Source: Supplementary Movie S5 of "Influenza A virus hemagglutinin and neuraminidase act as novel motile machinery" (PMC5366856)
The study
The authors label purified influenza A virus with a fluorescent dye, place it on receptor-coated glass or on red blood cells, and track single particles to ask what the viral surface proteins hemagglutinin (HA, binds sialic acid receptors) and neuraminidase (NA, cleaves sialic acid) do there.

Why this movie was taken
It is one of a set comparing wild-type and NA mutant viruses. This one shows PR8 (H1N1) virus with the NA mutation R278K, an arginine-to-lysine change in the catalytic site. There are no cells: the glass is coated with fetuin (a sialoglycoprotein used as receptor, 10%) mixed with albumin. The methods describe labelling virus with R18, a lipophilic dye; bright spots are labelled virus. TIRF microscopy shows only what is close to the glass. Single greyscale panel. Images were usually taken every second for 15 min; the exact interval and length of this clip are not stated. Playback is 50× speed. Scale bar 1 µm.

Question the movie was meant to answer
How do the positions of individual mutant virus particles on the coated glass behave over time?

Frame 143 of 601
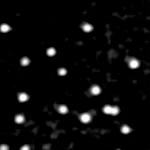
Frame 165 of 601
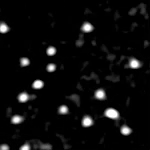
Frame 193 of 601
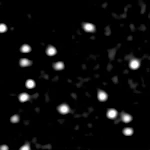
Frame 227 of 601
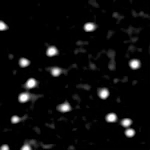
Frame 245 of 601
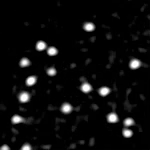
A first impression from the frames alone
Virions converge on a neighbour until their spots merge, and one such doublet turns and comes apart. Seen: three pairs close in. The lower-row pair overlaps, its long axis changes orientation between 143, 155, 165 and 189, it is a single round spot at 172, then it splits to about 0.6 µm at 193. The central companion moves from about 0.5 µm to overlap. The right-hand companion goes from about 0.5 µm at 505 to about 0.4 µm at 549 and unresolved at 566-583. At 172 the centres may be about one virion width apart, closer than note 5 assumed. Established: poor NA activity leaves sialic acid on viral glycoproteins, and NA-deficient virions aggregate through HA. Inference: R278K virions may grip each other reversibly as well as the fetuin. Other pairs stay apart or separate, so coincidence or a receptor-rich patch remains possible.

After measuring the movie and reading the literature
Close virus pairs look like chance encounters
Three pairs of mutant flu particles do drift together until their spots blur, but unrelated walkers at the same crowding would do this about as often, so this one field gives no evidence that the particles grip each other.

The test that would decide the reader's mechanism, removing sialic acid from the virions, cannot be run on these movies. What can be tested is whether pairs meet more often, or stay longer, than independent walkers.

Influenza particles crawl on fetuin-coated glass by swapping HA-sialic acid bonds. The reader saw three pairs of R278K particles close in until their spots merged, one turning and separating. The approaches are real in 3 of 3 pairs: from about 0.5 µm to 0.2-0.3 µm. But 2 of 3 settle near 0.3 µm, over two diameters of a typical spherical virion (established). Spots 0.27 µm wide, clipped at full brightness, blend at that distance without contact. In the third the ruler fails: lone virions fitted with two spots give 0.12-0.25 µm. Its axis swings about 40 degrees with the brighter member on the left before and after, so no full rotation is needed.

Are three such approaches surprising? No. About 15 particles share a field 6.5 µm across. Replaying the 52 measured tracks independently gives 3.6-3.8 lasting approaches on average, and three or more in about 70% of 400 runs; their lifetimes match too. Overlapped blobs number 0.47 per frame against 0.9-1.3 expected. Shifting one partner in time leaves pair counts unchanged. Immobile spots attract no extra neighbours, which argues against a receptor-rich patch.

Some things count the other way or limit this. The right pair's steps correlate at 0.44, though they are drift-sized. Co-motion of the lower pair is untested. Adding five sticky pairs raises overlap only from 0.89 to 1.23 per frame, so common aggregation is disfavoured but one or two contacts would be missed. It is one field.

Overlap is also seen in 4 of 4 other movies, including wild type. Wild type has 0.13 of the R278K overlap; its lower density predicts about 0.16. The mutation need not be invoked. S2 and S3 were not tested against chance.

The source paper does not discuss virus-virus contact in its text, or show it in Figures 1, 2, 3 or 5 or Supplementary Figure S1. PMC6107293 already states that NA prevents virus aggregation by desialylating viral glycoproteins, so even a true positive would be a live view of a known tendency.

Verdict: approach and optical overlap are seen; contact, rotation as a unit and attraction are not shown. Chance encounter is the best explanation, about 87%.

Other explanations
Reversible HA-sialic-acid grip between R278K virions: about 6% for any of the three pairs. For: NA activity 34.5% of wild type; virion aggregation with poor desialylation is established; the lower pair stays unresolved about 48 frames; right-pair step correlation 0.44. Against: approaches, lifetimes and overlap are no more than chance; 2 of 3 pairs stop near 0.3 µm; overlaps occur in wild type. The deciding tests (sialidase-treated virions, two colours) cannot be run on these data.

Shared receptor-rich patch: about 4%. For: 2 of 3 companions stall beside an immobile virion. Against: 8 long-lived immobile spots have fewer, not more, resolved neighbours than random placement: 0.23 at 0.33-0.45, 0.55 at 0.45-0.6, 0.42 at 0.6-0.8 µm.

Image artefact or splicing: about 3%. No duplicated decoded frames (minimum difference 2.4). Slow common drift (about 0.18 µm) cannot change pair distances. Clipping and blur create the merged look and are part of the best explanation.

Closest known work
Nearest opened: PMC6107293 (keyword passages). Same idea: NA desialylation of virus envelope glycoproteins prevents virus aggregation; also NA-driven rolling. Differs: biolayer interferometry, no tracked pairs. Nothing is left as new, because the pairs here do not exceed chance.
PMC3227662 (keyword passages): NA removes sialic acid from HA and NA; cell-to-cell handover, not pair motion.
PMC5752937 (keyword): influenza C motility in the same type of glass assay; the keywords found no aggregation or collision passage.
PMC10214370 (keyword): motility on receptor gradients; no match for aggregation, cluster or collision.
PMC3341378 (abstract opening only, not opened): NA-deficient H3N2 rescued by low-affinity HA.

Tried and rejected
Sub-0.25 µm fits as proof of contact: lone virions give the same. Lower-pair step correlation as proof of independence: withdrawn, fits unreliable there. Repulsion: free-placement surrogates exceed the observed overlap in all runs, but fixed-immobile in 84% and landing-exclusion in 60%, so not claimed. Outward across-pair radial steps (+15 to +17 nm at 0.3-0.6 µm): partly expected geometrically for random walkers, and merged pairs drop out. Excess pairs elsewhere: wild type g = 3.5 at 0.8-1.0 µm and R103K g = 2.2 at 0.5-0.6 µm; the time-shift ratio is 1.03 in the first and 1.28 in the second, where virions are immobile and few. They are long-lived neighbours in small samples, and none is in R278K.

